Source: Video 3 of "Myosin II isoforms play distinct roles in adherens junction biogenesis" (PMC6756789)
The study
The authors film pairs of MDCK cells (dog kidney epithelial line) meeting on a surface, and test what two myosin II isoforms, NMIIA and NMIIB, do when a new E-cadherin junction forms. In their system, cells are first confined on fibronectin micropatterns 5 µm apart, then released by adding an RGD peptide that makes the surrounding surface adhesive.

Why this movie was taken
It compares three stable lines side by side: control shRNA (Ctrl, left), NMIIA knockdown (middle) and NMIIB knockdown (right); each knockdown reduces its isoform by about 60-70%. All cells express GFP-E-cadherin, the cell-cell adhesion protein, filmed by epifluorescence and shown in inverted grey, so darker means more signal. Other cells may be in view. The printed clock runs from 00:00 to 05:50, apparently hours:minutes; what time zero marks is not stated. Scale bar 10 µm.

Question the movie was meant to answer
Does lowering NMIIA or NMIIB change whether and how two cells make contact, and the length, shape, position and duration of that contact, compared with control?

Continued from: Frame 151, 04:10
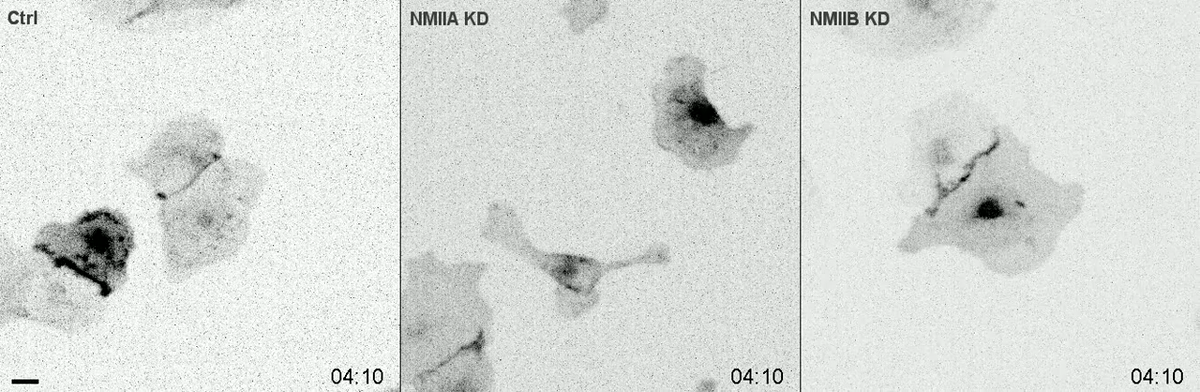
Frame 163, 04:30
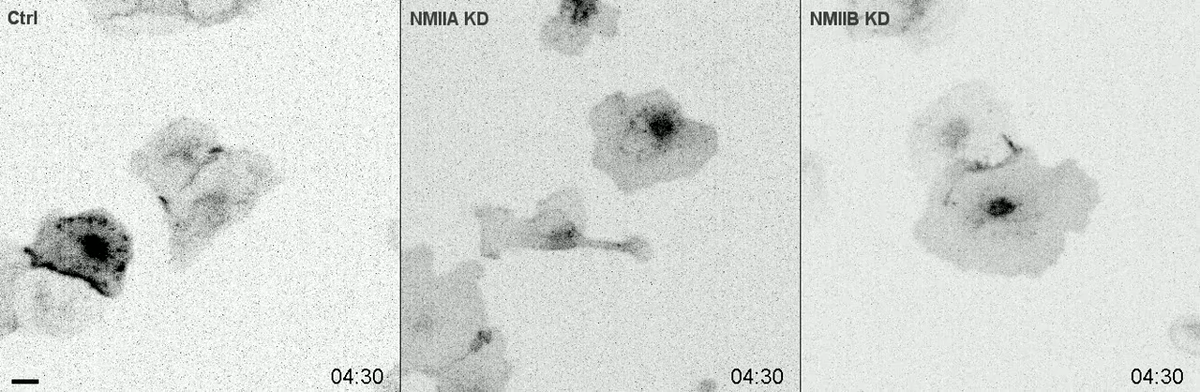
The NMIIB-knockdown pair stays together but cannot keep its junction aligned. By 04:20 the continuous E-cadherin line bends as the brighter cell draws in its pointed arms and spreads into a rounded fan. By 04:30 it is a crooked line with one dense stretch and a weak end, bowing about 7 µm out of line. The pale area inside the bend still carries weak E-cadherin signal above the bare substrate, so it is probably the partner's thin lamella rather than a gap. The straightening at 04:10 was therefore temporary, but contact was not lost.

In the NMIIA knockdown, the right cell contracts around its nucleus by 04:20, then spreads a broad lamella; the left cell raises a lamella and shortens its process. The gap narrows to about 10 µm, without contact. The lower neighbours' E-cadherin line also shrinks to a clump by 04:30, so that junction formed but did not hold its linear shape.

Controls also remodel: the upper junction fades centrally and becomes uneven, with puncta at its ends, as its lower cell tapers. The brighter junction lengthens to about 35 µm and stays continuous, slightly curved, as its bright cell spreads.

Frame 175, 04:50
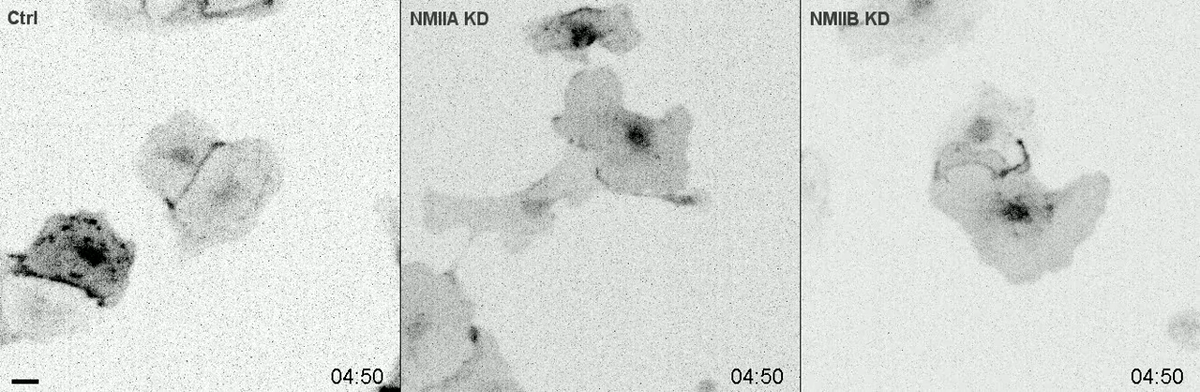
The control pairs keep repairing their junctions, while the NMIIA-knockdown cells make another attempt at contact. The upper control junction regains its faded centre by 04:40 and is nearly straight by 04:50, at about 30 µm with puncta at both ends, consistent with cadherin recruitment under tension. The brighter one stays continuous at 35 µm or more but less dense, while its cell spreads and E-cadherin puncta ring its free edge.

The left NMIIA-knockdown cell lengthens its thin process and just reaches its neighbour with a lamella by 04:40, then pushes a broad arm into its side by 04:50. Their contact carries only scattered puncta and a short dense edge, so adhesion is probably young. The free process has gone, but a line ending in a similar dense bulb and fan now runs along the neighbour's lower margin. The process has therefore probably swung up against that cell, although a folded edge of the neighbour could look similar.

The NMIIB-knockdown cell draws a continuous curved E-cadherin line by 04:40 around its partner's thin, pale lamella. By 04:50 the two sheets overlap in part, leaving a dense hook and a weaker arc: contact persists, unaligned.

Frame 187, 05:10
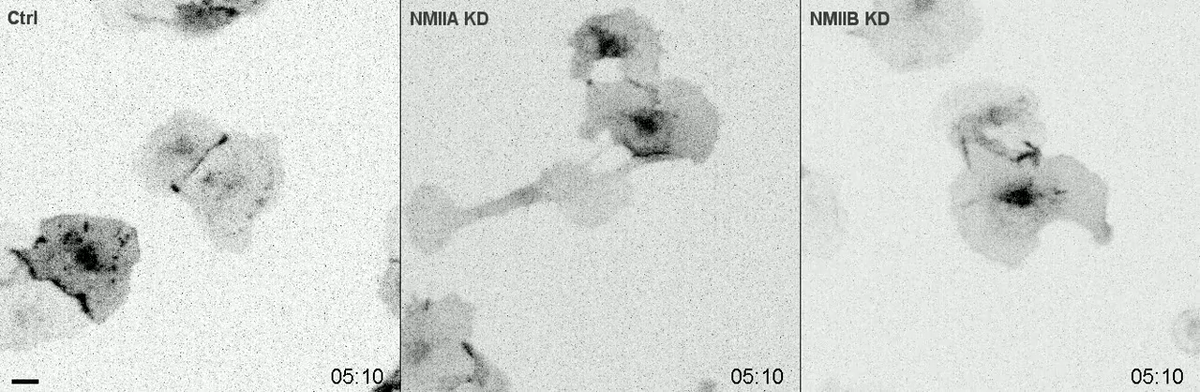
The right NMIIA-knockdown cell exchanges partners: its contact with the left cell collapses as it meets a third cell above. By 05:00 a gap opens within the left contact while the right cell pulls in its upper lobe. By 05:10 the left cell has stretched into two spread ends joined by a narrow waist, leaving only faint strands to the right cell. A dense E-cadherin band crosses the right cell's underside at 05:00, with lamella beyond it and a bulb past the margin, so it may be the left cell's process lying against that cell. By 05:10 a faint strand from the left cell still runs toward the band, although contracted, folded membrane remains possible. The third cell moves down on two lobes, one meeting the right cell at a small E-cadherin focus, the other along a short, jagged line, probably new adhesion. The lower neighbours' clump lengthens into a short line.

The NMIIB-knockdown pair keeps contact, but its E-cadherin arc breaks into a zigzag and ends in a branched cluster beside the partner's pale lamella, suggesting uneven pulling.

Both control junctions persist. The upper shortens to about 27 µm with dense ends; the brighter one tilts and bends but stays nearly continuous.

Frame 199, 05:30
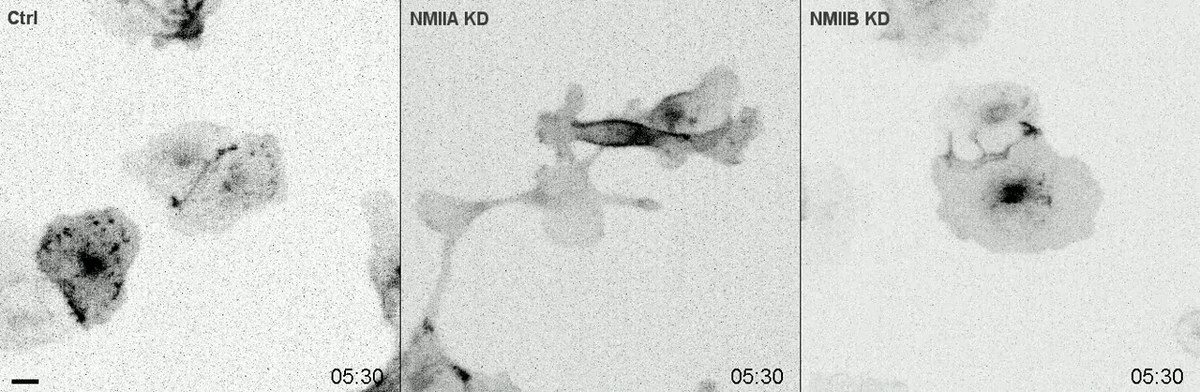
The NMIIA-knockdown cells keep trading contacts. By 05:20 the right cell's lamella overlaps the left cell again along a curved E-cadherin line, while the third cell withdraws one lobe into thin strands. By 05:30 the right cell has contracted into a spindle, reducing the left contact to narrow processes. The third cell now lies along the spindle's other half, where a dense E-cadherin line may be new junction; equally dense free edges make membrane thickening a strong alternative. The left cell extends several arms, one reaching the lower neighbours near an E-cadherin focus, again suggesting poorly coordinated protrusion.

The NMIIB-knockdown cell withdraws its side arm and rounds up. Its contact briefly straightens at 05:20, then scallops around pale parts of the partner, which still carry weak signal. Contact therefore probably remains continuous while the line is pulled unevenly.

The upper control junction persists near 30 µm, with dense ends. The brighter one straightens at 05:20; by 05:30 its dense E-cadherin covers only about 20 µm. The faint neighbours still line the bright cell's flank, so cadherin has probably withdrawn from part of a contact that remains.

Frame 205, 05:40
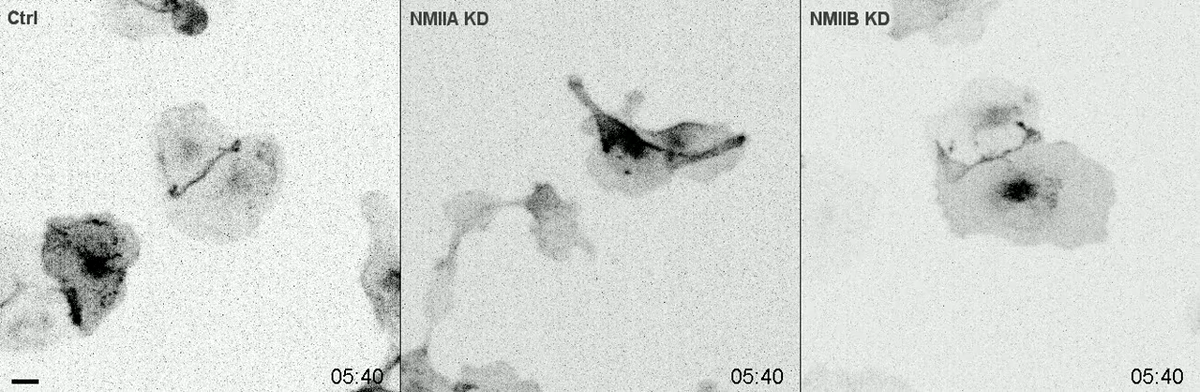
The right NMIIA-knockdown cell drops its left contact again and stays against the third cell. It withdraws the lobes and processes that reached left, leaving a gap of about 9 µm, then spreads a new lamella from its underside and keeps one thin upper process. The left cell withdraws its free arm and contracts into a denser body, still drawn out toward the lower neighbours, where the E-cadherin focus is no longer clear. A dense line runs from the right cell along the third cell into a long arm that reaches where the right cell's own lobe had spread. It may be junction, but the right cell's contracted, retracting margin would look similar.

The NMIIB-knockdown pair pulls its scalloped strands into a more continuous, bent line of about 35 µm around the partner's pale lamella, with dense ends. The contact holds along its length but stays about 8 µm out of line.

The upper control junction becomes continuous near 30 µm with dense ends, as its upper cell shifts around it. The brighter one's dense segment shortens to about 13 µm, although faint neighbours still lie along the rest of the flank; cadherin probably clears from there or gathers at the remaining end.

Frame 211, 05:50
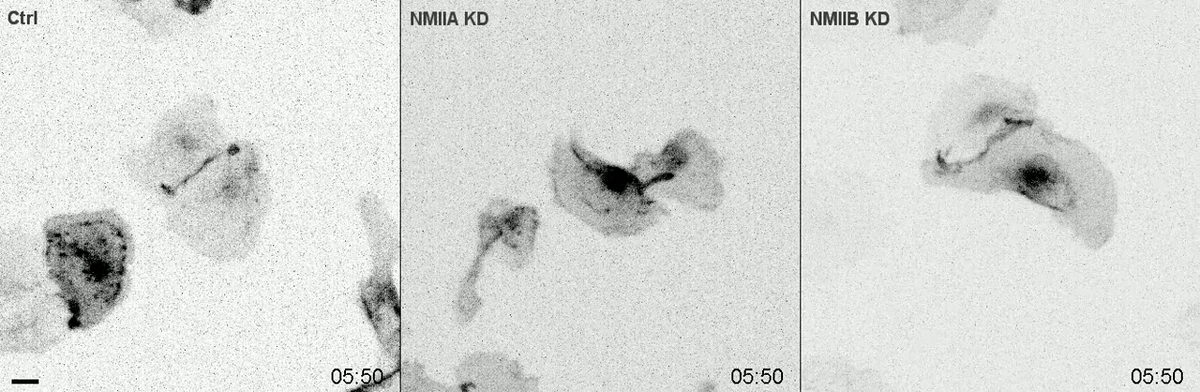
The NMIIA-knockdown cells end the movie without a stable pair. The left cell releases its anchorage among the lower neighbours and shortens into a compact body with a trailing process. The right cell spreads a broad lamella that takes in the base of its upper process and narrows the gap to about 5 µm, without contact. The long arm beside the third cell shortens to a dense rod of about 13 µm that stays continuous with the right cell, while the third cell spreads away. The arm was thus probably the right cell's retracting process, with or without adhesion along it; the rod may still mark a small junction.

The NMIIB-knockdown pair keeps a bent E-cadherin line of about 40 µm as the brighter cell becomes a crescent, so contact persists but remains poorly aligned.

The upper control junction stays straight near 30 µm. The brighter one's dense E-cadherin shrinks to a clump, although its faint neighbours still border the cell.

In these examples, NMIIA knockdown mainly coincides with unstable contact and NMIIB knockdown with misshapen contact; replicates must establish cause.

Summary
E-cadherin on touching cells binds across the gap and clusters, while actomyosin tension aligns or tears the contact. One control pair probably touched already at 00:00; the other pairs reached each other through lamellae, in all three lines.

The upper control pair touched near 01:00 and built a thin, straight E-cadherin line by 02:00. Despite fading at 02:40 and 04:30, it stayed near 30 µm to 05:50. The brighter control pair straightened its dense edge by 01:30. Its dense E-cadherin then shrank to a clump between 05:30 and 05:50, although faint neighbours still bordered the cell.

The NMIIA-knockdown pair met by 01:00, parted by 01:40, met again by 02:30 and stayed loosely linked until its tether disappeared by 04:00. Contacts at 04:50 and 05:20 also failed; the right cell ended against a third cell.

The NMIIB-knockdown pair touched by 01:30, formed a line by 02:00 and kept contact to 05:50, but its interface repeatedly bent, turned and became lamellar overlap.

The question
The movie answers partly. Neither knockdown prevented first contact. The NMIIA-knockdown pair made brief, mostly narrow contacts with little E-cadherin (03:30) and was apart at 02:00, 04:30 and 05:50. This fits work in which MDCK cells lacking NMIIA failed to assemble E-cadherin at contacts (PMC5992523), though partial depletion still allowed lines elsewhere. The NMIIB-knockdown pair kept its contact, with a line up to about 40 µm long, but it broke into strands (03:40), moved around the pair (02:00 versus 05:50) and strayed up to about 11 µm from straight (03:00). The upper control junction strayed at most about 2.5 µm when traced; the other control was more bowed and lost dense E-cadherin late. Thus duration suffered mainly with less NMIIA, shape and position with less NMIIB. With one main pair per knockdown, ten-minute sampling and uneven reporter brightness, causation needs replicates and rescue.

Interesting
1. The upper control junction keeps E-cadherin puncta at its ends, even when its centre fades (04:30); a control pair in the study's Video 1 also has dense ends. The ends may carry most load and seed repair. The pattern is clear; its cause is uncertain. Test with vinculin or tension-sensitive α-catenin staining, and laser cuts at ends versus centre.

2. The NMIIA-knockdown tether stretched to about 55 µm at 03:50 with an E-cadherin swelling along it. A small adhesion may resist strong pulling without broadening into a junction. Confidence is low, because bunched membrane looks similar. Test with two-colour E-cadherin in mixed pairs and a membrane marker.

3. NMIIA-knockdown cells split into competing lobes and long tails, yet the left cell showed a dense E-cadherin line beside a lower neighbour (02:30), and the lower neighbours held a line among themselves for about an hour (03:10 to 04:20). Erratic migration, rather than weak adhesion alone, may break contacts. Confidence is moderate. Test by confining knockdown pairs on micropatterns, measuring traction and pairing knockdown with control cells; confined contacts should last if migration is the main cause.

